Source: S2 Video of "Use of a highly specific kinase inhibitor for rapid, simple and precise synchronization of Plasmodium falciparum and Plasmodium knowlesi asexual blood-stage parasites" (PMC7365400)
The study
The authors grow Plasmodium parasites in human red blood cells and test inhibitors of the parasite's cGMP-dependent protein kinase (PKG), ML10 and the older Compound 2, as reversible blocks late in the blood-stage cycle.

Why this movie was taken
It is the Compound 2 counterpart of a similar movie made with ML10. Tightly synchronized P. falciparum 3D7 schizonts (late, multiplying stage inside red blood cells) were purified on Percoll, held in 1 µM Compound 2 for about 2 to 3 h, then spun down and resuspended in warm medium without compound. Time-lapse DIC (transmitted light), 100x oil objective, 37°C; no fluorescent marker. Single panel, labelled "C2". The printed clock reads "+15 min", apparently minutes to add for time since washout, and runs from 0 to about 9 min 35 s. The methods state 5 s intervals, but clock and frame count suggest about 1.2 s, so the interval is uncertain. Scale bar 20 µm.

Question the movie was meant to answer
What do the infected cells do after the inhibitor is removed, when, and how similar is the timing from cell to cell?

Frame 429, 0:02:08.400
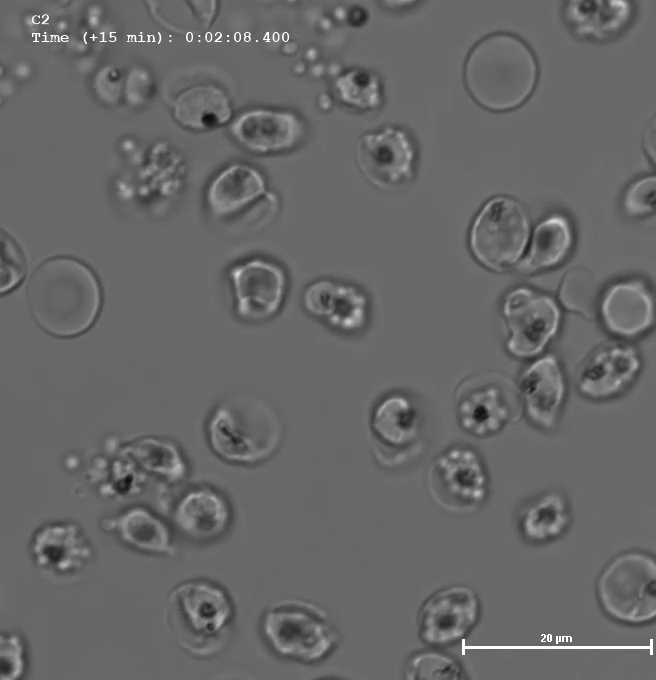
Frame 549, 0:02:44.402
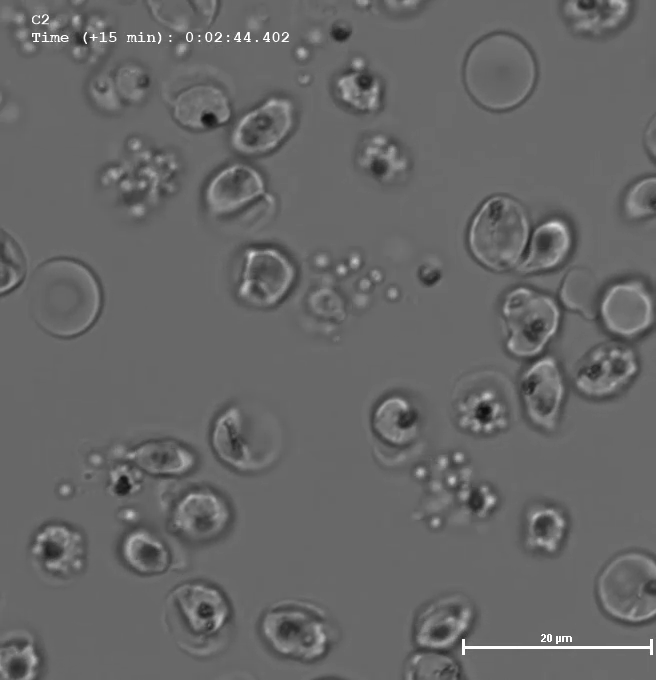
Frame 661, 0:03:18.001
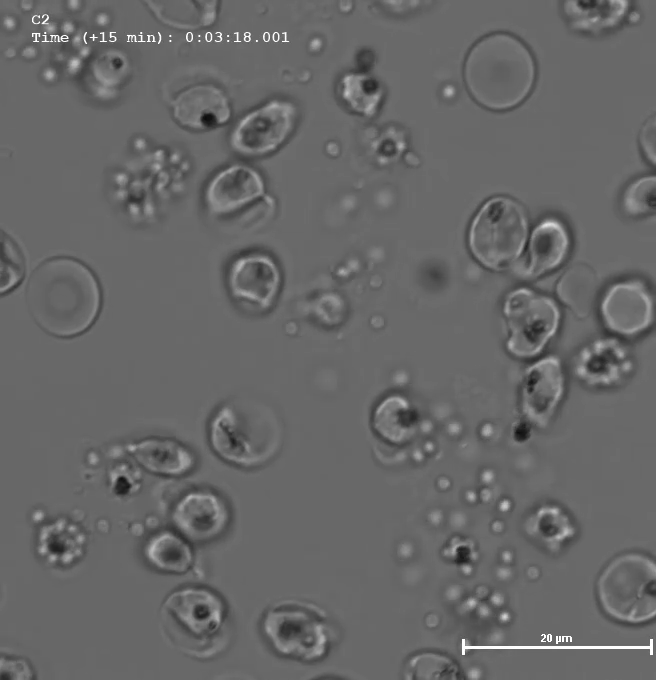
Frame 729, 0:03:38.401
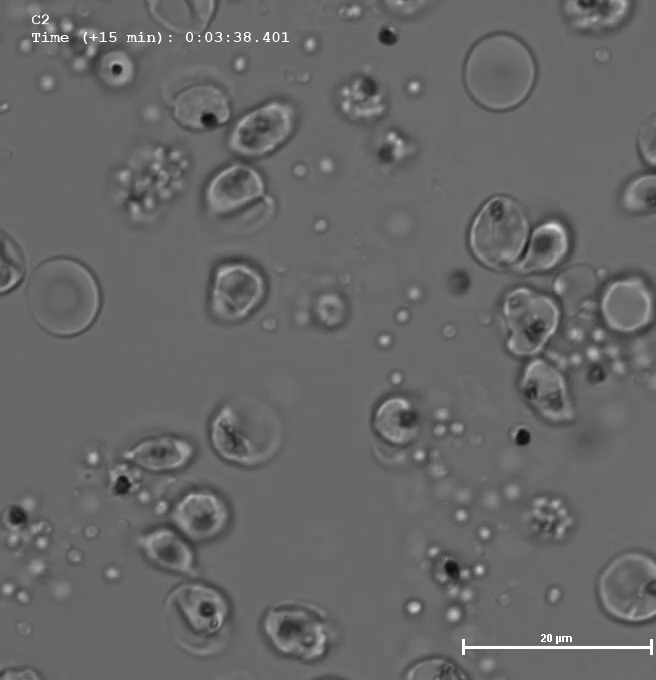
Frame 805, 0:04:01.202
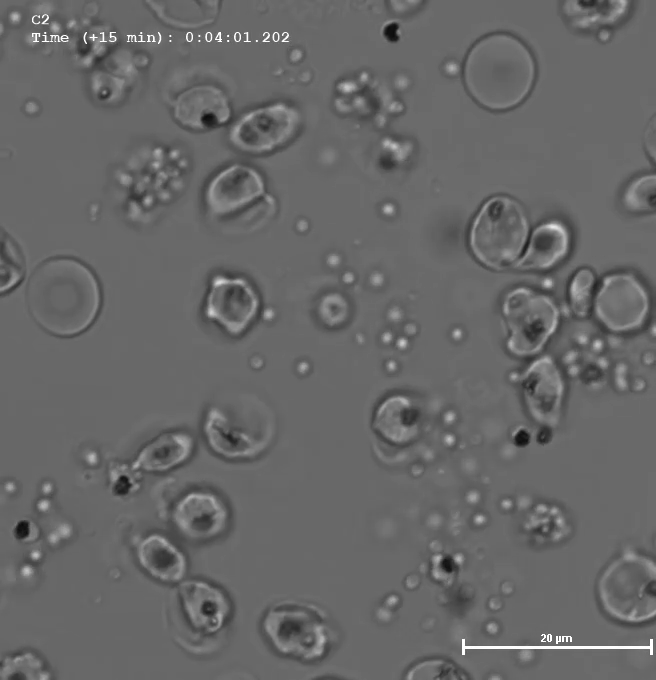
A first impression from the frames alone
One parasite lobe bursts while its partner in the same apparent host cell turns into a persistent pale body. Frames: the scalloped lobe becomes grape-like and scatters around clock 2:26. The smooth lobe, with its own pigment, does not burst; it fades within seconds to a pale ring about 4 µm across and is still there at the end, having released nothing. Known from other work: PKG drives the release of effectors that open the vacuole and then the host cell. Inference: in a doubly infected cell, the egress decision may be made per parasite or per vacuole, and opening the shared host does not make an immature parasite egress. The movie may therefore show an immature parasite left exposed by its sibling. Two adhering red cells, or focus change adding to the fading, remain possible.

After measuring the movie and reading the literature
One parasite leaves; its cell-mate stays behind
In one of five apparently double-parasite cells seen to burst in two movies, one malaria parasite bursts out while its smooth neighbour is clearly left outside as a small pale ball that is not seen to release anything for the remaining seven minutes.

When a red cell carries two malaria parasites, do they leave together? Of five two-lobed or two-pigment cells followed through their burst in two movies, three went as one event, one clearly left a sibling behind, and one probably did. The cells were picked by eye. The tests that would settle the cause (a host-membrane marker, a vacuole marker, a DNA stain, a viability dye) cannot be run on these films.

The clear case lies near the centre of the Compound 2 movie. One lobe is knobbly, the look of a segmented schizont; the other is smooth. Each has pigment. About 15-18 seconds before rupture the pair rounds up as a unit: aspect ratio falls from about 1.45 to 1.14 at near-constant area, with the smooth lobe drawn in beneath its partner inside one outline. At about 2:25 the merozoites scatter with one pigment body. The smooth body stays with the other, pales, turns granular and persists as a ring about 5 µm wide, halo included. No merozoites are seen to leave it for seven minutes.

Whether this was one host cell is inferred. The silhouette, 39 µm², fits a single infected cell (about 25-46 µm²), but that test is loose: a two-pigment cell in one clear outline measured 51 µm². A separate cell touched by another burst did not fade, but that is one cell, not attached beforehand. Sharpness of five other cells speaks against a global focus shift; two of three local brightness controls did drift, and a dark speck returns late in the ring, so rotation or depth plays some part. The abruptness of the paling failed: one tracking showed a step, another did not isolate it, and a third rose there.

The ML10 movie's probable case is a pale pigmented ring thrown from a bursting cell, untraceable to a prior lobe. The three cells that burst as one looked knobbly in both halves beforehand, which fits unequal maturity as the difference but is too few to prove it.

The simplest reading is unequal siblings, at about 65%. Control of egress per vacuole, or by PKG, is untested; the smooth sibling may be dead or damaged. The source paper scores timing only; its Figs 4 and 5 do not report it. The nearest opened work shows vacuoles released intact when NK cells lyse the host. What is new is a sibling as the apparent cause, in one cell.

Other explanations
(a) Two small adhering red cells, only one bursting: about 20%. For: waist, no membrane marker, loose area test. Against: joint rounding and fading after the burst; one touched separate cell did not fade (n=1). (b) One parasite, the smooth lobe being residual host or an unsegmented part: about 12%. For: pigments lie close together. Against: one pigment leaves, another stays. (c) Pure focus change: about 3%. Against: sharpness of five other cells, and the burst itself is one-sided whatever the focus. Local depth or rotation does contribute. (d) Within the shared-host reading, a dead, arrested or Compound 2-damaged sibling cannot be told from an immature one; the source's viability data (Fig 4) show no significant loss at 2-3 h but are population averages.

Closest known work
Nearest opened: PMC10659167 (passages): when NK cells lyse the infected red cell, parasitophorous vacuoles are released intact or stay in ghosts, some PI-negative for over 67 min. Same: host lysis alone leaves a vacuole body. Differs: the lysis comes from NK cells, not a sibling. Left as new: a sibling parasite as the cause, in one clear cell. PMC7365400 (source, opened): immaturity offered for whole cells, not for two parasites in one. Opened by keyword only, no match on double infection: PMC13183284, PMC11731718, PMC3564835, PMC10325081, PMC4608996, PMC3649973, PMC5500368; by their search abstracts they treat the egress steps and effectors, and PMC11731718 names rounding-up before vacuole and host rupture. Searches (eight in all) returned no paper on unequal siblings at egress. Older closed-access work could not be checked.

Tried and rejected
Sudden lysis of the freed body at frames 537-541: seen in one tracking, contradicted or not isolated in two; dropped. Sudden late lysis of the ML10 ring near frame 2316: brightness drops, then partly recovers while the body tumbles; rejected. Leaving a sibling behind as the usual outcome: rejected, 3 of 5 burst as one. Top-left pale pair in the main movie: no rupture seen, drifts out of focus and partly out of crop; not counted. Duplicate frames: none. Main-movie outlines at frames 497-561 include merozoites and were not used. One sheet failed on frame numbering and was redone.

